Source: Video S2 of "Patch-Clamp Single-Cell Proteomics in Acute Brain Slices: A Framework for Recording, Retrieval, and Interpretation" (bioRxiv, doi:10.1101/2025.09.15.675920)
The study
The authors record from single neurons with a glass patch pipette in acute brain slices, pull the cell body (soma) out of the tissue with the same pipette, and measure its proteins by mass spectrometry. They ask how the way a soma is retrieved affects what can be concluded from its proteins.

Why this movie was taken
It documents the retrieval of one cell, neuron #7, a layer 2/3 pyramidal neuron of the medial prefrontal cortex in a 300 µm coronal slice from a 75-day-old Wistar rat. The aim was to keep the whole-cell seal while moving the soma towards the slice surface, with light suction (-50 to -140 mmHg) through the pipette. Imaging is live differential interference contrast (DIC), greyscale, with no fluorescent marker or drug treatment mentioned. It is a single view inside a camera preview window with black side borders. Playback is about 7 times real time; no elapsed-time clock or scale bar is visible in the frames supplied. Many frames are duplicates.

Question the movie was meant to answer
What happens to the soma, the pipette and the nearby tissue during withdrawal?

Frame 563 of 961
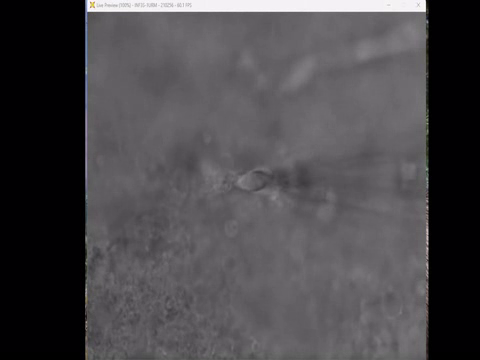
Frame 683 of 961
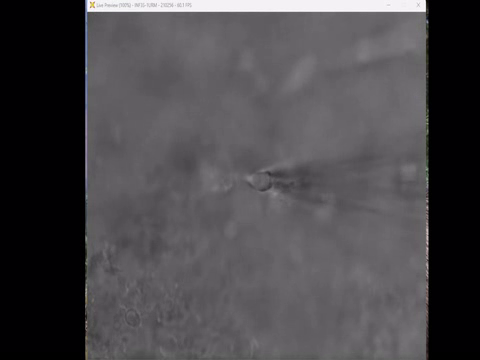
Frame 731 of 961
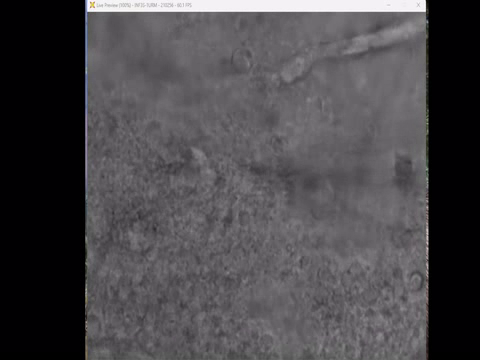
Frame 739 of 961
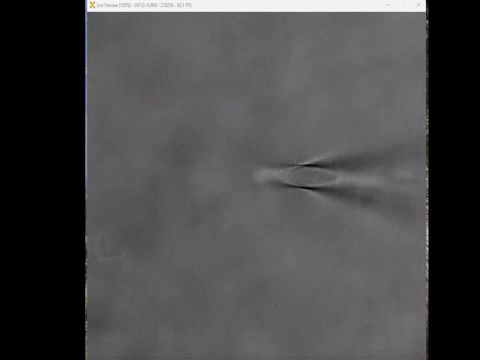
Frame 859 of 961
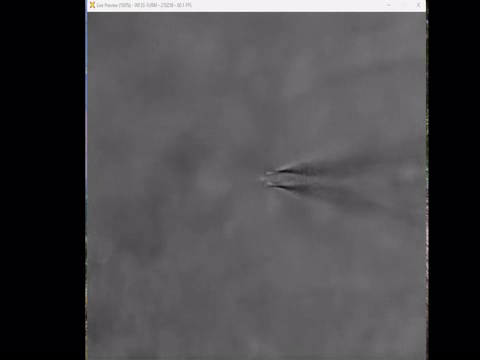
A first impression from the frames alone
The soma enters in two stages: slow loss of volume outside a fixed mouth, then a separate passage of the last cap as a plug. Seen: from 563 to 714 the body shrinks from a lens to a small sphere while the mouth stays put. A mouth-sized bead is still there at 796 and by 851 only a small remnant projects. By 878 the mouth is blunt with material inside, and by 906 that material lies farther up the lumen. Established: in whole-cell mode cytoplasm is continuous with the pipette, and soft cells creep under steady suction. Inference: the first stage may empty cytoplasm through the ruptured patch while the membrane bag shrinks, and the second may be the bag, or a stiffer remnant, coming off the rim. Soluble cytosol and membrane or nuclear proteins would then enter at different times, so stopping suction early or late would give different proteomes.

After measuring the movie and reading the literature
One neuron enters pipette stepwise; bead swells first
In one brain cell drawn into a glass pipette, the body shrinks slowly against the mouth and the rest goes in by separate steps, and the small bead left outside rounds up and swells in outline before it enters; whether cell sap, membrane or nucleus enters first cannot be told from this unlabelled movie.

What the claim most needs is missing: a suction or access-resistance log, a label for membrane, nucleus or cytosol, and an in-focus view across frames 729-747. None could be obtained here, so the reading that cytosol enters before membrane is untested. Everything below concerns one cell.

Seen: neuron #7 enters in steps. While the view is still, a smooth body sits against a fixed mouth and its traced outline falls from 340 to 196 px between 563 and 721. The rate is uneven: the area is flat over 579-625, and the mouth-side radius hardly changes over 613-653 before it falls. A soft drop flowing through a fixed opening would look like this (the collapsing-sphere model), and so would routine cytosol extraction.

By 660 a bright cone projects from the far pole. The operator sweeps focus (729-747). Afterwards a faint ring and a bright cone sit at the mouth. The ring goes at 759-765, with a weak front in the lumen that slips back. The bead left outside does not keep shrinking. Its outline grows from 61 to 104 px (765-805) with steady pipette sharpness, whereas a fixed bright patch shows no significant trend. It also rounds up: the long axis shortens slightly while the short axis nearly doubles. Integrated contrast does not clearly rise, so I claim a larger, rounder outline, not more volume. After another sweep the bead is swallowed (849-875), and a bright plug moves up the lumen.

Inferred: the bead is the former cone, perhaps a neurite stump, rather than the last cap of the soma. The focus gap leaves this open, and manual suction changes could set the timing of both steps.

None of the three other movies shows the sequence. Neuron #6 ends with a plug in the lumen but its entry is hidden; neurons #4 and #1 end outside the mouth.

The paper says that neuron #7 'gently entered the electrode' and that suction was adjusted. Figures 1-7 show no entry time course; the uncaptioned ufigs were not opened. The nearest paper, PMC7757288, already describes shrinking a cell by suction and then drawing a body into the tip. What is left as new is the bead's rounding and outline growth between steps, in one cell.

This is therefore a real but ordinary mechanical event. The Zenodo recording could show whether the steps match suction or access resistance; only labels could show what each step carries.

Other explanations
1. First reader: cytosol leaves first through the ruptured patch, membrane bag or nucleus later; about 20%. For: whole-cell continuity (established) and the cytosol-then-nucleus order in Patch-seq. Against: DIC cannot separate cytosol leaving from the whole body flowing in; the rim stays smooth, though this does not exclude it. The bead's growth is against simple continued emptying. 
2. Steps set only by manual suction or pipette moves, no mechanical staging; about 18%. For: sweeps before each step; suction adjusted. Against: none direct; no log. It overlaps with the best explanation. 
3. Bead is the nucleus corking the mouth; about 5%. For: a round mouth-sized body stalls. Against: it starts as a pointed cone with no nuclear outline. 
4. Focus or codec artefact for the main events; about 2%. Against: registration, sharpness, fixed-patch control. It remains possible for the 759-781 lumen transient alone.

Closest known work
Nearest: PMC7757288 (opened): suction until the cell is 'reduced significantly in size', then the nucleus is drawn into the tip and corks it. Same: shrinkage first, a body in the tip later. Differs: deliberate, nucleus identified. LEFT AS NEW: only the rounding and outline growth of the outside bead between steps, in one cell. 
PMC8428855 (opened): soma visibly shrinks under light suction while the nucleus is attracted; much of the cell is left behind. 
PMC10225623 (opened): collapsing-sphere entry at a fixed pipette radius; same geometry as stage 1, in T cells without tethers. 
PMC5509708 (opened): neuron lifted on the tip, then aspirated; same endpoint. 
PMC11304297 (opened): whole cultured neuron aspirated for proteomics; no stages in passages read. 
PMC12458218 (opened): earlier version of the source.

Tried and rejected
Minimum-intensity tracking of the right rim jumped to the pipette shadow after about 667; replaced by circle fits and whole-outline tracing. The '-50% volume' sphere estimate was dropped: it rested on part of the rim. Kymographs on rows 181-191 missed the axis, redone. Lumen-front readings of x=268 before 761 were dropped as the lip, not a front, so the jump is given only by its end point. Joining the stages in one volume curve was rejected because focus and view change at 721-753. A contact sheet failed on even frame numbers, rerun. Seconds not given: frame rate unknown.

